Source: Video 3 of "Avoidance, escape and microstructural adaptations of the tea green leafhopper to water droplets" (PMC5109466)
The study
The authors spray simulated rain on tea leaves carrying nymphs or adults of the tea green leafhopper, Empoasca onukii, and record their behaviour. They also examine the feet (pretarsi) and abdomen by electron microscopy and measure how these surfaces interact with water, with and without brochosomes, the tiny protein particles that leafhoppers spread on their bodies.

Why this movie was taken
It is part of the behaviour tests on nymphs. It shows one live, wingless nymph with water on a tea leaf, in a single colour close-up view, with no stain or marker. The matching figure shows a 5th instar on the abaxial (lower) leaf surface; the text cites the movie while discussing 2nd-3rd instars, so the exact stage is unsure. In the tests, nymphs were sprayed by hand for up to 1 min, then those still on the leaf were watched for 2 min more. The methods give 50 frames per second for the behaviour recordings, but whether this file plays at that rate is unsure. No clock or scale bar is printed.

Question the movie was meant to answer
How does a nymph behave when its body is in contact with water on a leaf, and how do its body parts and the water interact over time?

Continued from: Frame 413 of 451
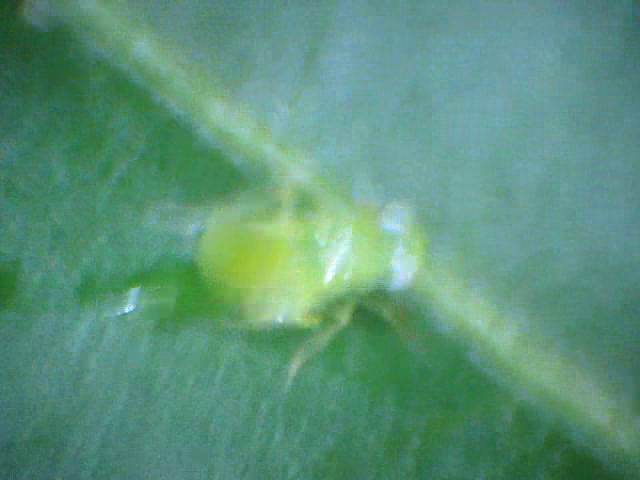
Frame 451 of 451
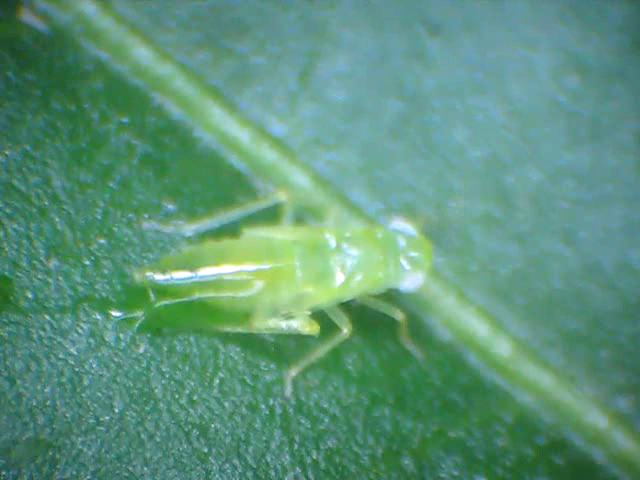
The nymph lowers its abdomen for a third time, returning its rear to the remnant water. The raised posture outlasts the jolts and holds until about frame 426. The tip then extends backward, slowly at first and faster from about frame 436, as the abdomen levels. The feet stay planted while the thorax edges forward by about 4% of body length, so bending of the abdomen, not walking, produces the backward extension. The descent starts before the tip visibly touches water, suggesting muscle action or relaxation, with capillarity perhaps helping only once contact is made.

The remnant that receives it is narrower beside its rear end than before the jolts, and its margin has nearly stopped moving by about frame 421. By frame 451 a thin, bright line joins the tip and flank to the water, consistent with a re-formed meniscus. A beaded loop appears on the back at frame 445, before that link, and resembles the loop in the water; both are probably lamp reflections, so I would drop the bubble suggestion.

The movie ends without complete escape: water repeatedly catches the abdomen, but neither dislodges the nymph nor stops it stepping and lifting free. Whether repeated lifting helps shed water remains a guess.

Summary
The nymph is pitted against capillarity: its legs hold the leaf and push the body forward, while water menisci hold the abdomen and hind legs back. It began with its abdomen raised, lowered it into water (frames 11–29, touching at about 24–25), then freed its near-side hind leg in steps (62–86) and walked toward the vein with its rear tethered (to about 159). Water slid off the abdomen tip (178–184), and a last bridge from flank to hind knee let go (193–196) as the abdomen rose. It lowered the abdomen again (about 229–247), and walked on as the water bridge behind the hind knee collapsed (299–307). The tip came free (331–333) and the abdomen rose from about 340 and stayed up to about 426, while the water strip behind necked and opened at about 372–374, leaving at most a thin strand. The posture outlasted several shifts of leaf or camera (391–414). The abdomen then came down a third time and apparently rejoined the remnant water (426–451). Its head advanced about 0.6 body lengths by frame 390. The whole sequence would last about 9 seconds at 50 frames per second, but the playback rate is unsure. Brochosomes cannot be seen here.

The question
The movie answers this partly. The behaviour is clear: the nymph keeps its foothold, apart from one small backward shift of the near-side middle foot tip (about 129–137), steps in a coordinated way (82–159, 274–330) and raises and lowers its abdomen; it is neither dislodged nor immobilised. Water is seen to bridge flank and hind leg, slide, refill and let go (62–66, 186–196, 238–307), and the abdomen tip releases cleanly (178–184, 331–333). Contact recurs, so escape is incomplete at frame 451. The movie does not show how far water covers the back, because a similar glint is there before contact (17–24, 240, 445), nor water under the body or at the pretarsi. One nymph, without a dry or brochosome-free comparison, cannot show what causes the release.

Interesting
The abdomen is seen in the raised posture three times (it starts raised and rises twice) and lowered three times. At both rises, the tip loses its link to the pool about 5 to 8 frames before the abdomen visibly foreshortens. This could be a way to shed water, a response to being wetted, or posture unrelated to water. I am confident of the movements, not their purpose; a slight early lift would not show from above. Side-view filming of wet and dry nymphs would test it.

The water seems to follow the nymph: its front lies farther along the leaf at frame 390 than at frame 1, although the leaf has barely moved. The nymph may drag its own water along, which would explain the repeated re-wetting. The remnant also draws in on its far side (about 405–421) while its rear end stays put, so part of its contact line slides and part is pinned. I am fairly sure of both movements, less of the cause. Dyed water and dead nymphs pulled at the same speed would help.

The near-side hind leg often sits in or beside water and seems to anchor the bridge to the flank: the first release ends there (193–196), and its forward swing coincides with the later bridge's collapse (299–307). The folded leg may hold water by capillarity. I am moderately sure. Side-view high-speed filming, with hind legs fixed folded or extended, could test it.

